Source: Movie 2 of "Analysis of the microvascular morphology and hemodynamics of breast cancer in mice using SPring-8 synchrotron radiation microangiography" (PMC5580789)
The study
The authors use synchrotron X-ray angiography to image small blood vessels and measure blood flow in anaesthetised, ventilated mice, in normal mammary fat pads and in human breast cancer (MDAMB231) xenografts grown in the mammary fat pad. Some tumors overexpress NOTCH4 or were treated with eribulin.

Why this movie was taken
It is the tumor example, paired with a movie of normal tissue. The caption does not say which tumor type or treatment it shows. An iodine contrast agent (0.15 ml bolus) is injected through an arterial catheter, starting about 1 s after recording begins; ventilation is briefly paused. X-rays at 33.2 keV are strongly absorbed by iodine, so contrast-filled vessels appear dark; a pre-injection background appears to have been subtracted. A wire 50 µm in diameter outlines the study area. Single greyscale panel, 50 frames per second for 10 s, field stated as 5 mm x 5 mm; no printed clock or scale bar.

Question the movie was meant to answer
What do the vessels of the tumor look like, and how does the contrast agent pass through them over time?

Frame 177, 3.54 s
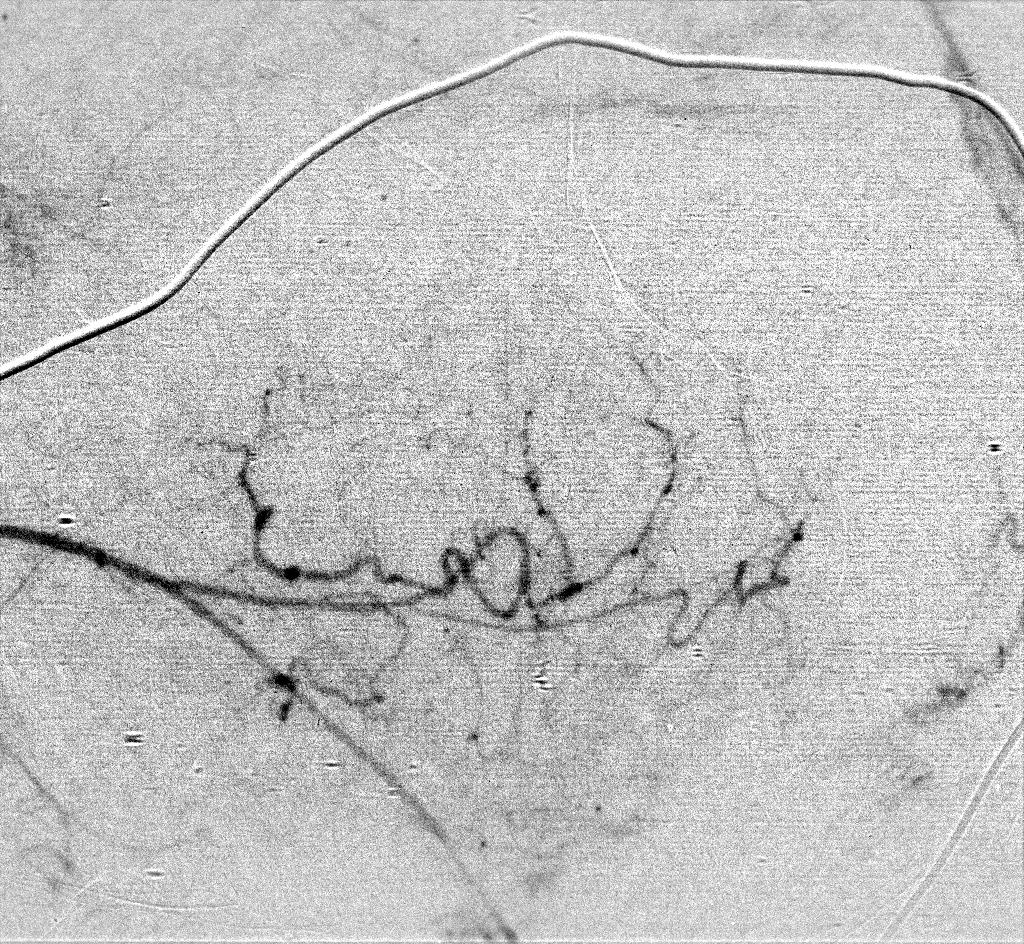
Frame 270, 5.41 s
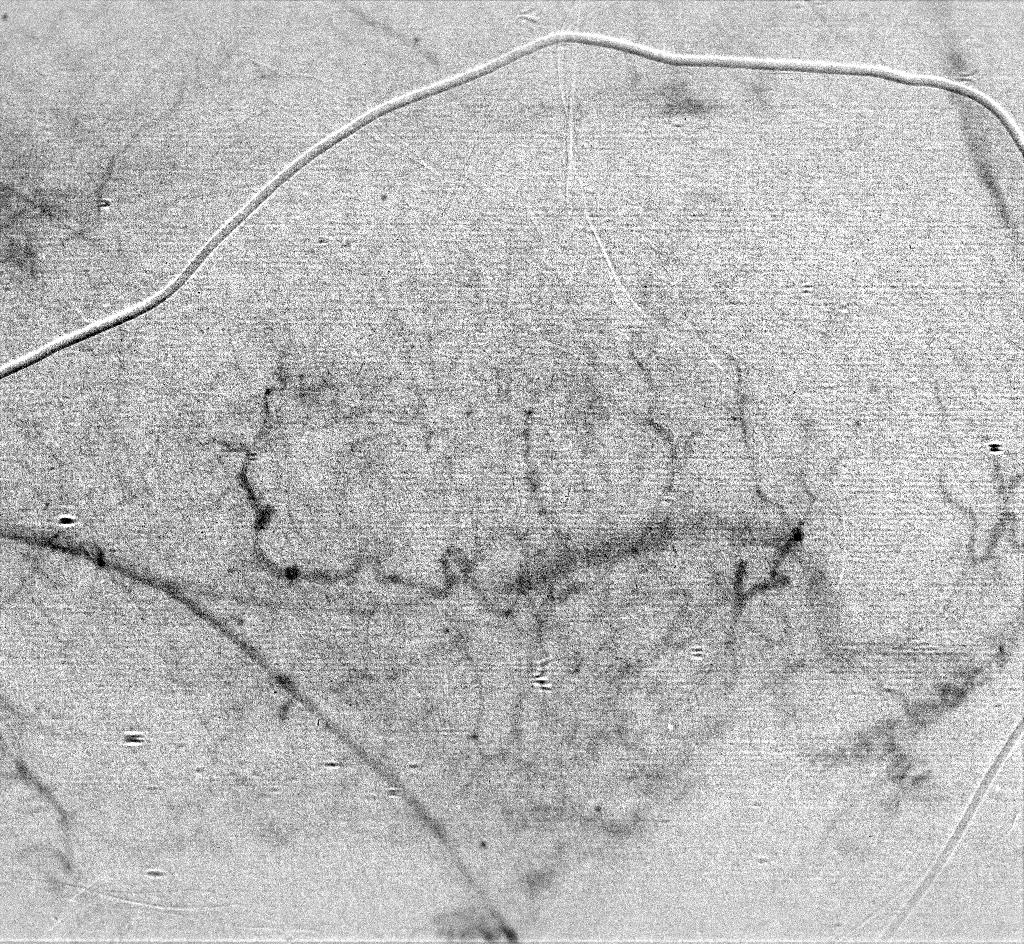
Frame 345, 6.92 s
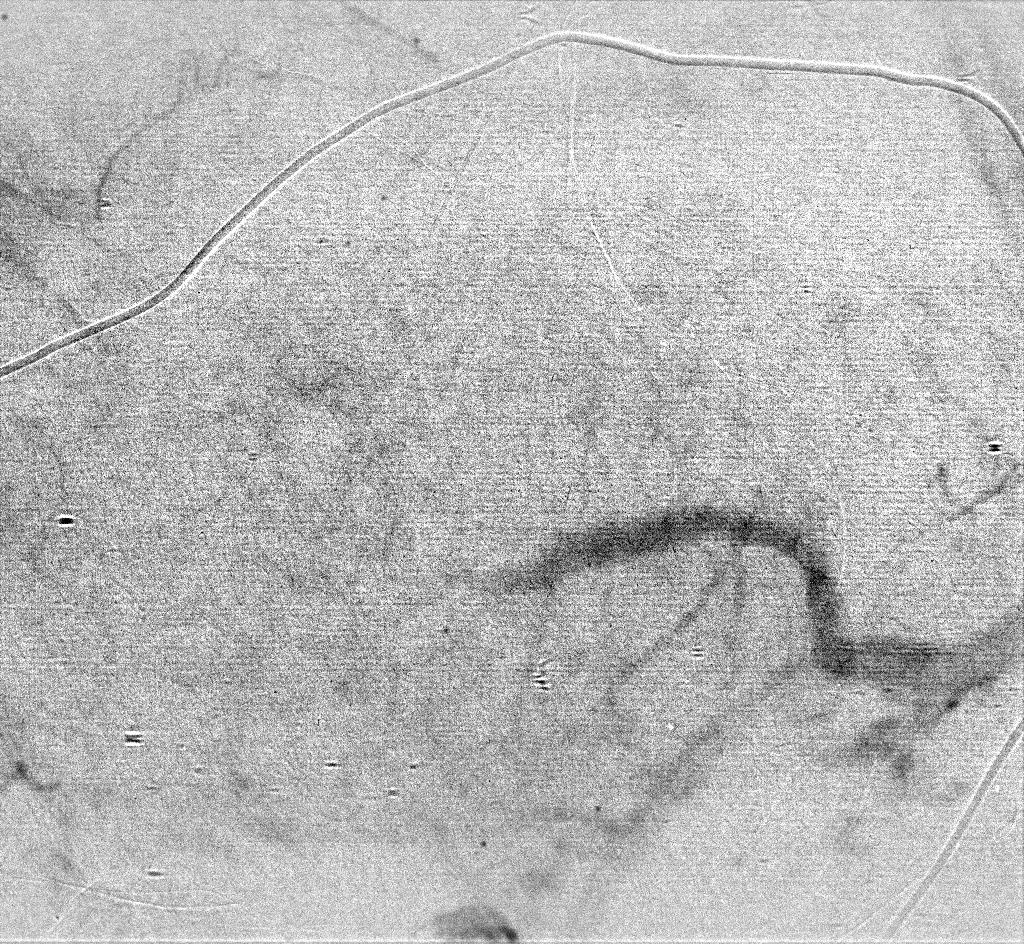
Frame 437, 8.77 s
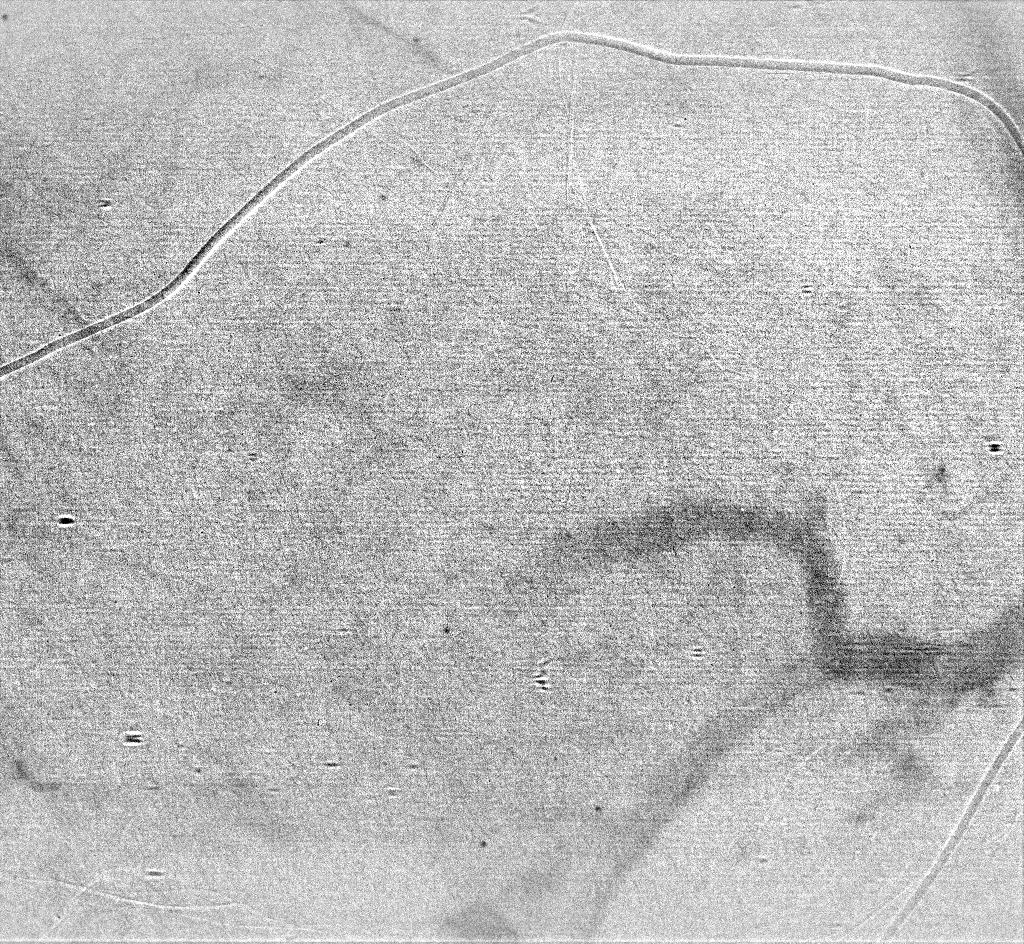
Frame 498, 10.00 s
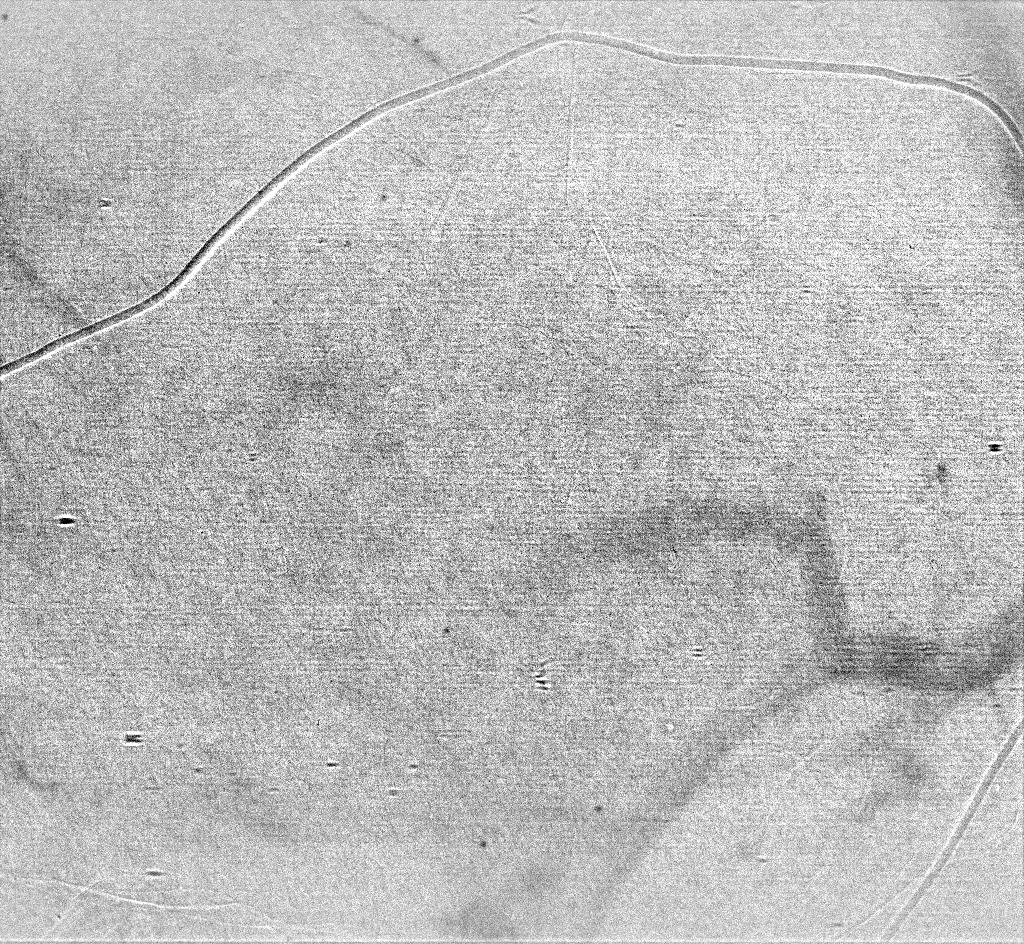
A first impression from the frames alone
Blood from the two veins may run side by side without mixing in the shared outflow. In the frames and kymograph, the outflow does not darken evenly across its width. Its upper side, continuous with the main vein, starts to darken around 4.6-5 s. The dark region then widens toward the second vein's side as a wedge, reaching full width only near 6.5-7 s, while the second vein itself is filling. Established knowledge: at the low Reynolds numbers of vessels this size, two joining streams can stay parallel for some distance. Inference: until the second vein carries iodine, its unlabelled blood occupies the lower half of the outflow. If so, one cross-section reads two drainage territories separately, and the width of each lane gives their relative flow. An averaged time curve across the vein would blur two transit times into one. The notes mention delayed filling of the second vein but not this transverse structure.

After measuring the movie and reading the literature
Tumor vein blood flows in unmixed lanes
In one mouse tumor movie, a vein just past the joining of two veins fills and empties with contrast unevenly across its width, probably because the two incoming blood streams run side by side with incomplete mixing.

First the limits. This is one confluence, in one tumor movie, after one bolus, in one projection. Neither blood speed nor depth could be measured, and the only other movie has no comparable junction, so repetition is untested.

What is seen: the shared outflow fills and empties unevenly across its width. Just past the bend, upper rows reach a quarter of their peak at about 4.4 s and lower rows at 5.1-5.2 s. On washout the upper lane falls to 0.63 of its signal while the lower keeps 0.96; the same sign holds in 3 of 3 cross-sections and for three background choices. A simulated uniformly filling vessel with the real motion and noise shows no gradient, and an implanted late lane is recovered. So this is not stripes, motion or thin edges.

What is inferred: the two inflows stay incompletely mixed, about 75% likely. The second vein's outer lane is still rising when the main vein clears (late ratio 2.30 against 0.51 and 0.73 for the two halves of the main limb). The gradient also reverses at the junction: the half of the main limb that becomes the upper side is its later half, yet in the outflow the lower side, where the second vein enters, is later. Adding the second vein's late curve explains the lower lane better than delayed, dispersed main-vein blood in 3 of 3 sections, though only narrowly in one.

What went against it: the lower side is not free of iodine until the second vein fills; it is at 75% by 6.0-6.5 s. Half-rise times are not ordered simply from top to bottom. Some late-curve signal appears in the upper lane of the middle section, and the fit gives upper lanes much of the second vein's early curve, against strict lane order; the curves are too alike for the weights to be read as flow. Fits prefer zero or slightly negative delays. A small early vessel adds to the first upper darkening, and overlap in depth cannot be excluded. Lane width therefore should not be used as relative flow.

The second vein itself shows an early inner and a late outer lane, which may be one lumen or two touching vessels.

The paper analyses only the arterial phase and none of its six figures shows this. Streaming in joined veins is an old idea (a 1954 title, a check, not openable) and parallel streams are standard in small channels. What remains new is one lane-like example in a tumor-draining vein, with the practical caution that an averaged venous curve can mix drainage routes.

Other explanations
(a) Slow blood near walls or in the outer corner of the bend (delayed, dispersed main-vein blood): 10%. Wall lag is real in the normal vein but symmetric. Tested in a check: clearly worse in 2 of 3 sections, nearly equal in 1, with non-causal delay. (b) The second vein overlapping the outflow in depth, or parallel touching vessels rather than one lumen: 12%. Not testable in one projection; the two-lane margin vein has a slight central dip. (c) Small arteries and venules on the edges: contribute to first arrival and to everything beyond x~950, where a lower-right cluster joins or overlaps, but arteries have washed out by about 7 s and cannot set the late contrast just past the bend. The third section is nearest this cluster and is the least clean. (d) Motion, detector stripes or thin round-vessel edges as sole cause: under 3%.

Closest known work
Nearest opened: PMC11639830 (portal-vein streamline-flow review). Same: blood from two tributaries proposed to stay separate in a shared vein, from ink injections in 1901 onwards. Differs: large vein, inferred from destination, disputed by the review. Also opened: PMC5517621 (microfluidic confluence): parallel streams after a junction are the standard laminar behaviour; artificial channel. Not openable: PMC1366298 (Helps & McDonald 1954, 'Observations on laminar flow in veins'), known here only by title from a reference list (opening failed); probably the direct precedent. The laminar phase of retinal fluorescein angiography is recalled knowledge; a check found no paper to test it. Ten searches found no open report in tumor veins. Left as new: only a direct X-ray view of uneven, lane-like first-pass timing in one ~0.2 mm tumor-draining vein.

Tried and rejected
Stripes, motion and edge threshold as sole cause. Earliest arrival as main evidence, because of the overlying small vessel. Half-rise order as evidence, because it is not monotonic. Lane width or fit weights as relative flow, because curves are collinear and lanes overlap. The second vein as one late input: its inner lane half-fills at 5.16 s, before the main limb, and its outer lane at 7.73 s. Earlier claim that the late curve is 0-4% in all upper lanes: corrected, true only just past the bend. First registration script failed, rewritten.

